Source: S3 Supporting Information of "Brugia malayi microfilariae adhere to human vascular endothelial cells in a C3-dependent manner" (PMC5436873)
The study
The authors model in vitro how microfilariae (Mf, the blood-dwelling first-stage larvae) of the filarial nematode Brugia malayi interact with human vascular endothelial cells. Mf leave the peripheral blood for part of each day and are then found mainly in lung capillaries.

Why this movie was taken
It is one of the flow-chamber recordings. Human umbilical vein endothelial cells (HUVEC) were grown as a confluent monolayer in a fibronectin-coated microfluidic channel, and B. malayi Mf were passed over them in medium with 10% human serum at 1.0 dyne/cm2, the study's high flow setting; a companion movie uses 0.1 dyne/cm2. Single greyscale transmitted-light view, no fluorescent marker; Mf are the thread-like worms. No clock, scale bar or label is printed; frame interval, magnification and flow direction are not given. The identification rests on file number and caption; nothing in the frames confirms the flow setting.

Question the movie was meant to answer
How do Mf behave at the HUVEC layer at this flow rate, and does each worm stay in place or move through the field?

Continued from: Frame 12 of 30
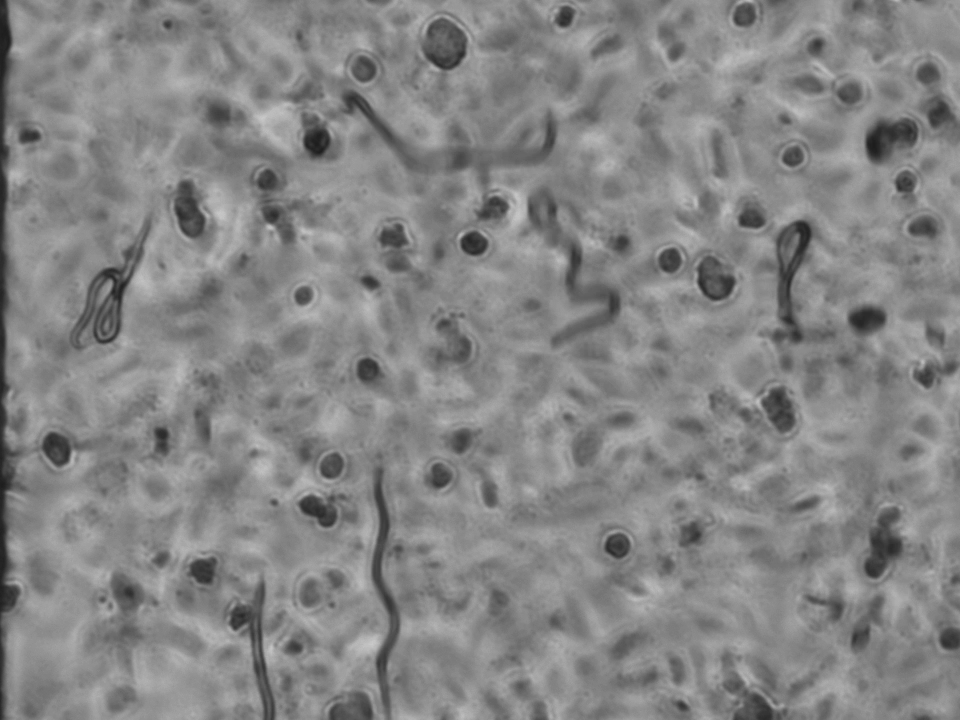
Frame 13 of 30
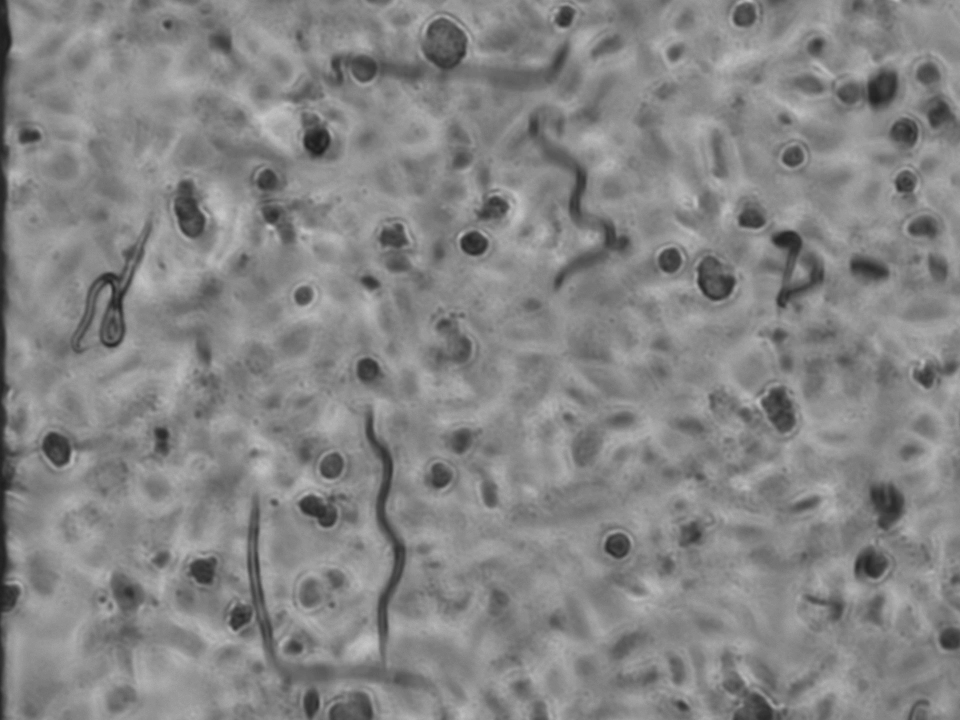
The held worm is pulling its upstream end back to its old hold. Its gathered upstream part moved downstream off the small dark body, which stayed put, and came to rest where both tips had lain before they reached upstream, so this is a return and not lost ground; a firm grip on that body by this part is now unlikely. The shift was about two-thirds that of the nearby loose cell, while the worm's downstream bend moved slightly upstream and one limb bowed sideways. Body-wall muscle, perhaps with drag on the upstream part, probably folded it; simple carriage would move both ends downstream.

The newcomer now lies nearly straight across the flow, blurred, and passes over two stationary cells without catching. The follower kept its zigzag while advancing. The fourth arrival moved a little farther than the third and brought in a sharply bent, blurred rear, so its body probably spans different heights. A curved tip has come back into view at the upstream edge, where the edge-cut worm had withdrawn, so that worm may never have left.

The coiled worm shortened its inner loop while its straight end stayed in place, again flexing without being carried.

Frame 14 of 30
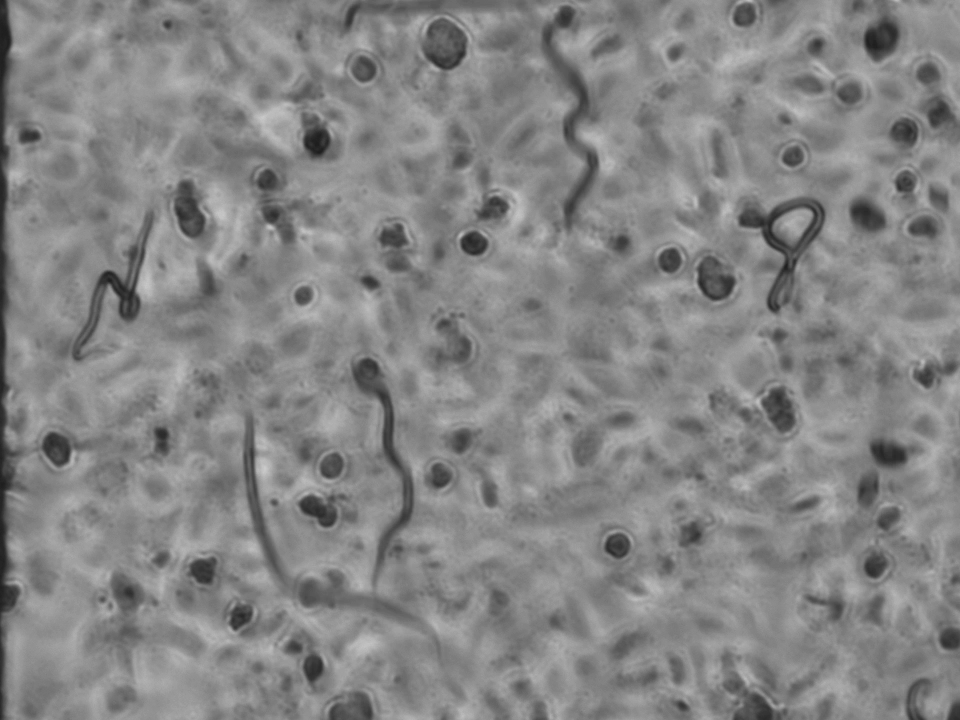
The held worm keeps its place as it unfolds. Its upstream end moved only slightly upstream while its folded part opened downstream into a broad, crossed loop. Opposite shifts in one body again point to body-wall muscle, with drag probably helping to spread the loop around an upstream hold. Almost its whole length is now sharp, so it probably lies flatter and closer to the HUVEC. The loop also meets a stationary dark cell, but the worm held position before that contact, so bracing there is only a possible extra.

The third arrival may be testing such a contact: its leading end curls at a rounded, unmoved cell and advanced less than its rear, though active bending above the cell would look similar. The fourth arrival advanced about twice as far as the third's leading end, so it is catching up. The follower unfolded its sharp rear bend into waves and travelled on, and the newcomer is leaving the field.

The coiled worm collapsed its inner loop into a zigzag while both outer ends barely moved, so its hold persists through strong flexing.

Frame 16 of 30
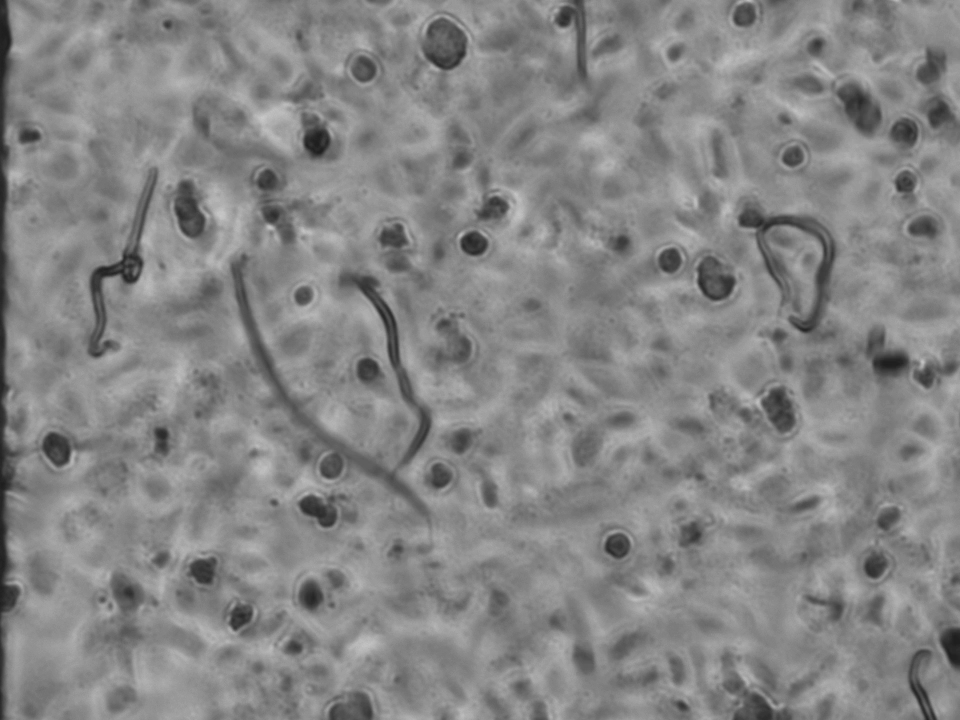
Contact with a cell did not stop the third arrival. Its leading end moved past the rounded cell, which stayed put, so my suggestion that it was testing a hold there is weakened. It now travels at about the pace of the dark loose cells, and the blurrier fourth arrival has drawn level, probably riding faster fluid farther from the HUVEC. The newcomer has gone and the follower is leaving.

The held worm uncrossed its loop and spread it wide, while both its upstream and downstream parts shifted slightly upstream. Drag cannot explain that, so body-wall muscle is probably working against a remaining hold. One corner still meets the stationary dark cell, so sticking there is possible but unproven.

The coiled worm drew its zigzag into a tight knot as its straight end reached downstream, well short of the carried worms' distance. Its opposite, thin end barely moved, making a hold on that side more likely now. The hooked tip at the upstream edge is advancing unusually slowly from the site where the edge-cut worm withdrew, so it is probably the same worm, reaching out from a place where it holds just out of view.

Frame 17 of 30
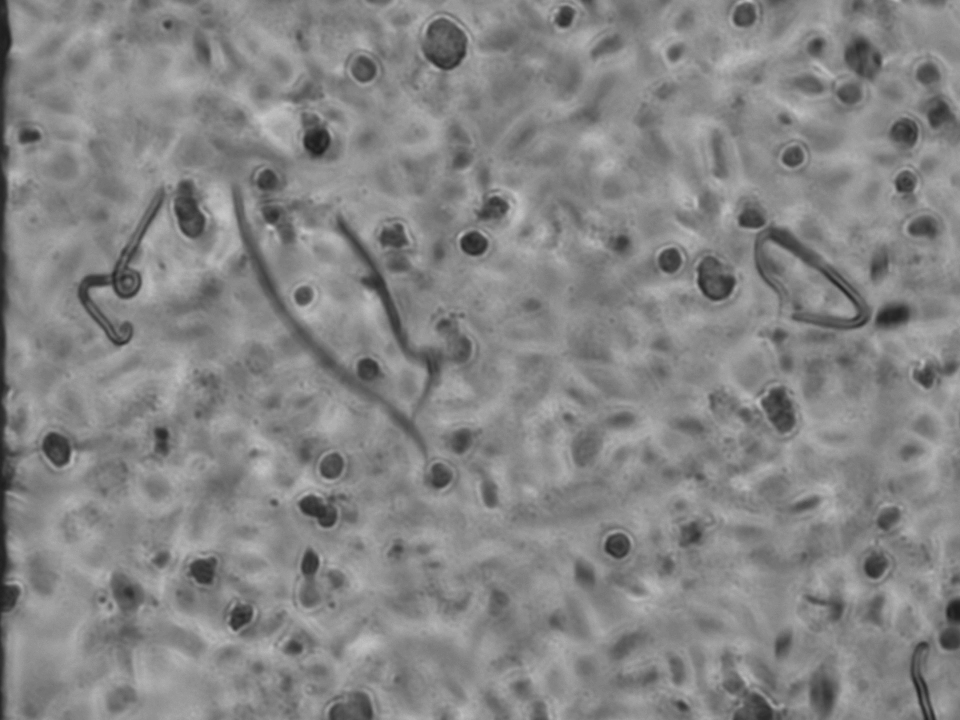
The held worm is driving part of its body against the flow without losing its place. One bend of its loop swung well upstream, opposite to the nearby loose cell, while the rest shifted less and slightly the same way. Drag cannot produce that, so body-wall muscle probably did, working against a hold that remains unseen. The corner that met the stationary dark cell has edged off it, so sticking there is now less likely.

The coiled worm opened its knot into a small ring as its straight end drew back upstream. The bend near its opposite end swung sideways and curled up, but the hooked tip stayed within about a body width or two of its earlier place, so a hold near that tip is still plausible.

The follower has left. The third and fourth arrivals travelled on, the fourth slightly faster; the third has blurred and passes over a small stationary dark body without catching. The hooked worm at the upstream edge straightened its tip but barely advanced while a neighbouring loose cell drifted past, so it may be held too, though most of its body is out of view.

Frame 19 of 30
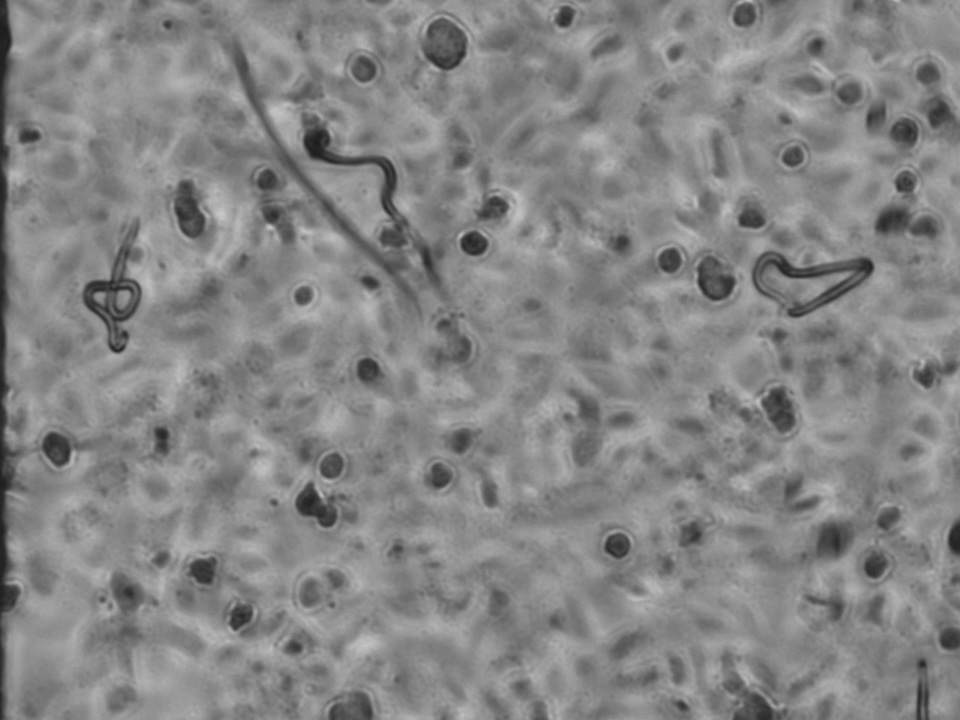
The third arrival may be starting to catch on the monolayer, while the fourth keeps riding the flow. The third's leading end reached a stationary dark cell and slowed as its rear kept coming, so its body bunched into a sharp S-bend. Its front half also came into focus, so it has probably dropped nearer the HUVEC. Its earlier cell contact did not last, so brief braking or overlap is equally possible. The fourth advanced with the faster loose cells.

The held worm's blunt bend swung downstream beside a drifting cell, while its opposite corner moved upstream and its gathered end stayed almost in place. Drag and muscle probably both act around a hold near that end.

The coiled worm enlarged its ring into a crossed loop, drawing its straight end upstream; its hooked end barely moved, which supports a hold there. The worm at the upstream edge drew its tip slightly upstream as loose cells passed, more consistent with holding or active bending than drift.

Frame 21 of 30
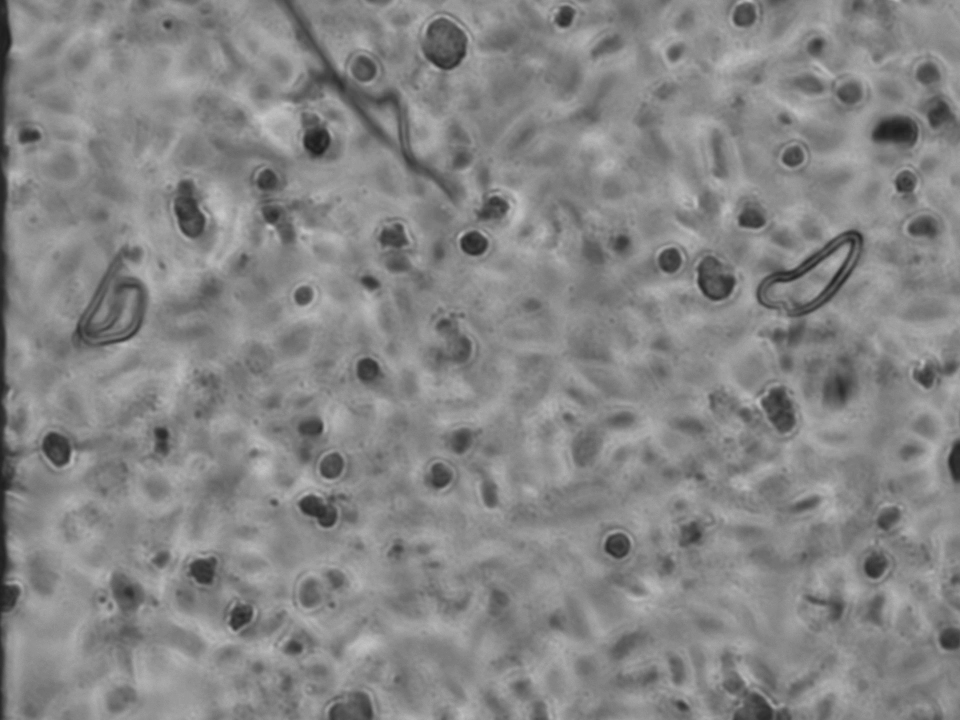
The third arrival's catch did not last, so near contact alone does not secure a worm at this flow rate. Its leading end was still beside the stationary dark cell early in the interval, then passed it as the whole S-bent body moved downstream; the cell stayed put. The worm blurred again, so it has probably lifted back into faster fluid, and brief braking or overlap now fits better than lasting adhesion. The fourth arrival moved farther, overlapping the third as its front left the field.

The held worm drew its loop into a narrow, tilted band: its far corner swung downstream while the bend beside the large cell moved upstream. Its gathered end hardly moved, again favouring a hold there with muscle reshaping the rest.

The coiled worm folded into nested limbs and drew its straight end upstream. Its hooked end first blurred in place and is now hidden by the limbs, so this interval neither supports nor excludes a hold there. The upstream-edge worm curved its tip and withdrew upstream almost out of view, contrary to passive drift.

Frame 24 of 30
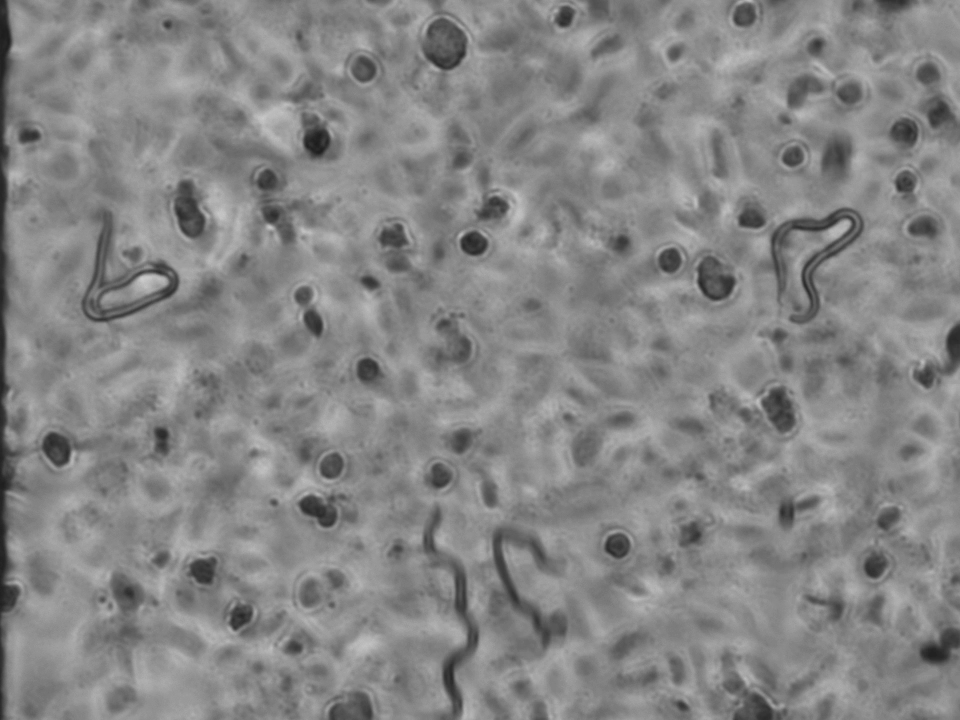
The held worm is now streaming downstream from its gathered upstream end, the clearest support yet for a hold there. The bend beside the large cell straightened out first, leaving a narrow hairpin whose single bend points downstream. One limb then bowed sideways and the other developed an inward bend, yet both ends remained close together near the old hold. Drag probably stretches the loop while body-wall muscle adds the lateral bends. A faint strand runs upstream from the thin end; it could be loose sheath or an attachment, but nothing here identifies it. A blurred loose cell passed across the loop without dislodging the worm.

The coiled worm unfolded its nested limbs into a loop and extended its straight end downstream. A faint, thin end now shows again upstream of its main bend, reaching the same spot as before it was hidden. The main bend moved downstream while that spot did not, so this worm too is probably held at its thin upstream end, with the rest of the body moving round it.

The third and fourth arrivals have left. Two more microfilariae entered side by side, one wavy and one opening its hairpin into a hook; both kept nearly the same pace, so their different shapes give neither a visible hold.

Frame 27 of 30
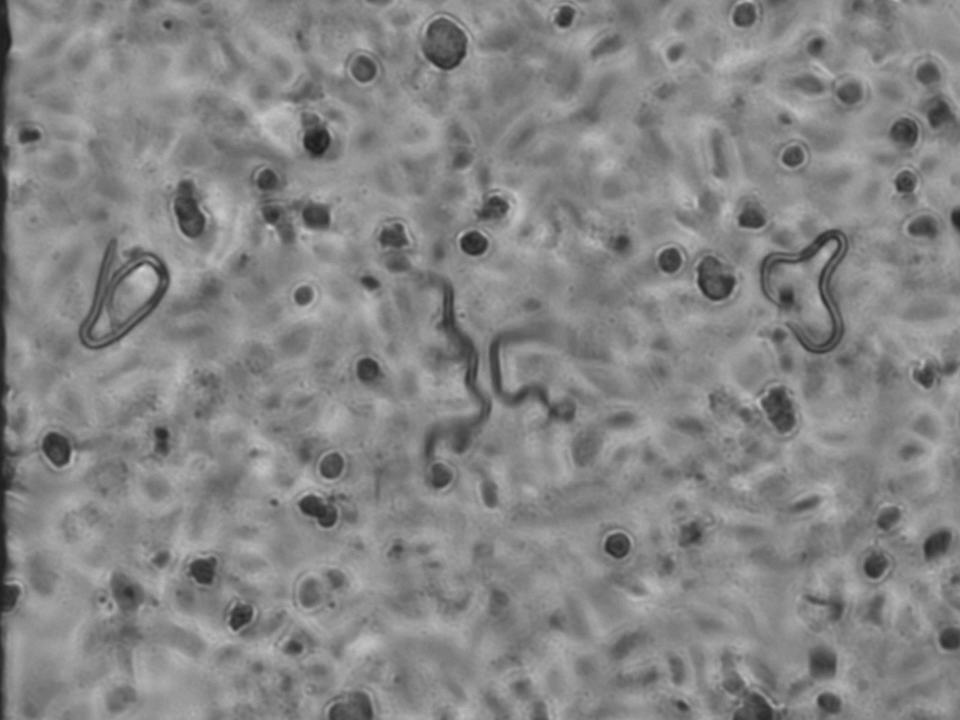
The held worm is pushing its loop against the flow while both ends stay beside its old hold, which strengthens the case for anchorage there. Its downstream bend drew back upstream, and its hooked limb lengthened into a broad bend that now reaches upstream of both tips. Drag would do the opposite, so body-wall muscle probably drove this. A loose cell drifted into the loop's outline without dislodging the worm. What it grips is still hidden.

The coiled worm also gained ground: its straight end and main bend crept steadily upstream, each by about two body widths, while its inner loop opened. Its faint thin end kept to the same spot until the main bend moved up over it. The main bend was never the anchor, then; muscle is probably moving the body round a hold at that thin end.

The wavy newcomer crossed stationary cells without catching, at about the pace of that loose cell. Its hooked neighbour no longer matches its pace: its front bend fell behind while its rear kept coming, bunching the body. Different heights in the flow, or active bending, could explain this.

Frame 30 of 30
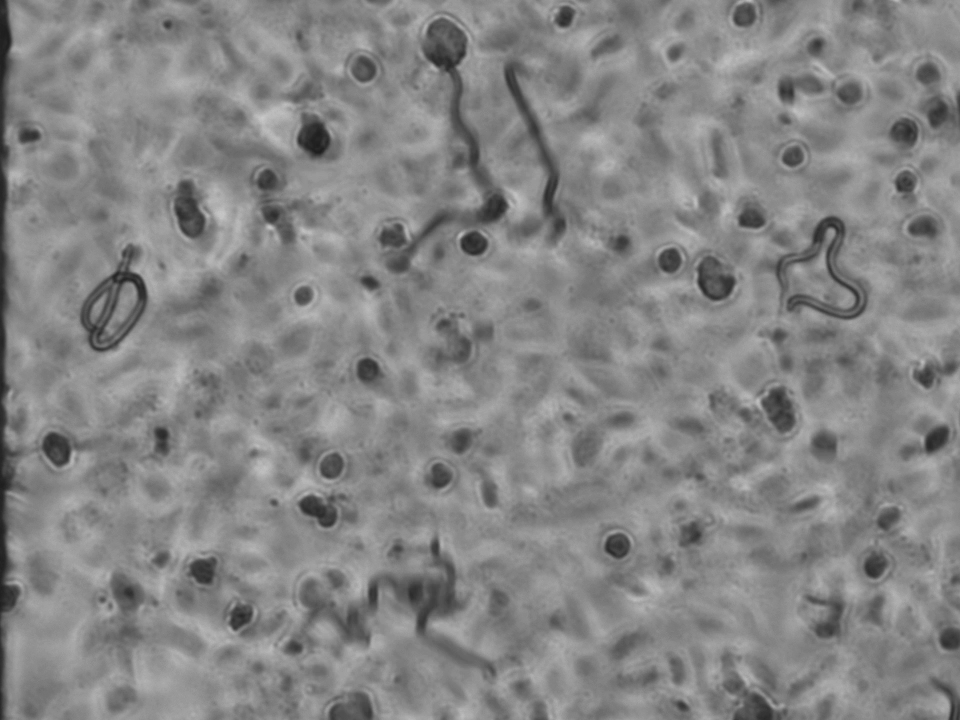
The movie ends with the same split: two worms hold while flow carries others through. The held worm kept both ends close together near the old hold as its broad upstream bend swung sideways and downstream. Its opposite bend hardly moved, and the loose cell left the loop without dislodging it. Drag could have helped push that upstream bend back, but a local hold still best explains why the whole worm does not follow.

The coiled worm changed little at first, then abruptly folded its straight limb into a compact crossed ring. Its main bend stayed almost in place while lying over the spot where its thin end was last seen, so body-wall muscle probably repacked the body around a hold near there.

The wavy worm again crossed stationary cells without catching. Its neighbour straightened its hook and its front pulled ahead, so its earlier lag was temporary. Upstream, a blurred zigzag tangle, probably two or more microfilariae overlapping or entwined, is drifting in at a similar pace, and a blurred tip has appeared close to where the edge worm used to emerge. Cell contact and bending are evidently not enough for lasting retention. The two holders share a thin end that keeps to one spot, but what binds it remains unseen.

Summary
A Brugia microfilaria stays at a vessel wall only if its hold resists the drag of flow. In this movie some worms on the HUVEC layer held and others did not. No clock is shown, so times are frame numbers.

Two worms held from frame 1 to frame 30. The looped worm folded, crossed and spread its body, even pushing bends upstream (frames 17, 27). Its thin end stayed within about a body width of one spot whenever it could be seen, while its thicker end ranged two to three body widths around it (frames 11–13). The coiled worm crept early, then alternated between rings, zigzags and knots. Its own thin upstream end kept reaching one spot (frames 8–11, 14–16 and 22–26). Body-wall muscle probably drove these movements, since drag cannot push bends upstream.

Six other worms drifted out downstream: one by frame 4, then others by about frames 8, 16 and 17, and two more by frame 24. They bent as they went, so bending alone did not retain them. The third arrival slowed beside cells (frames 14, 19–20) but passed on each time. Another pair and a tangle were still being carried at frame 30.

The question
At this flow, some microfilariae stay while many pass through. The movie shows this clearly for worms well inside the field: frames 1, 6, 12, 17 and 30 show the same two holders, and frames 2–8, 10–17 and 19–24 show others being carried out. Holding does not mean stillness, because both holders flexed constantly around a fixed end.

The wider question is answered only partly. One field with few worms gives no reliable retention rate, and the frames do not confirm the shear or show what the holders grip, so adhesion to endothelium, to the coated substrate or to debris remains possible. Nor do 30 frames show that a hold is lasting. In the study's other high-flow recording (S4), a worm held by its upstream end for about 20 frames, flexed, then came loose and was swept away. In its low-flow recording (S2) no worm stayed in one place throughout.

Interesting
1. Both holders keep a thin end at one spot while the rest of the body moves. This resembles the static co-culture recording (S1), described as worms bound by one or both ends and swinging from side to side. The looped worm also shows a faint strand at that end (frames 17, 24, 30), which could be loose sheath acting as a tether, or debris. My confidence in an end-hold is moderate to high, in a sheath tether low. Label the sheath and endothelial membrane, image in 3D, and compare exsheathed and drug-paralysed worms.

2. Holders were mostly sharp, while carried worms were often blurred and slowed only briefly near cells. Capture may require sinking into slow fluid near the HUVEC and then bonding quickly. Confidence is moderate for the height difference, low for bonding. Track worm height and contact time across shear rates, with and without serum.

3. A worm tip came and went at nearly the same upstream edge site in frames 1–9 and 13–20, reaching out and drawing back while loose cells drifted past. A third holder with its body just out of view is likely. A blurred tip near there in frame 30 could be this worm or a new arrival. Confidence is moderate. A wider, continuous recording would settle it.

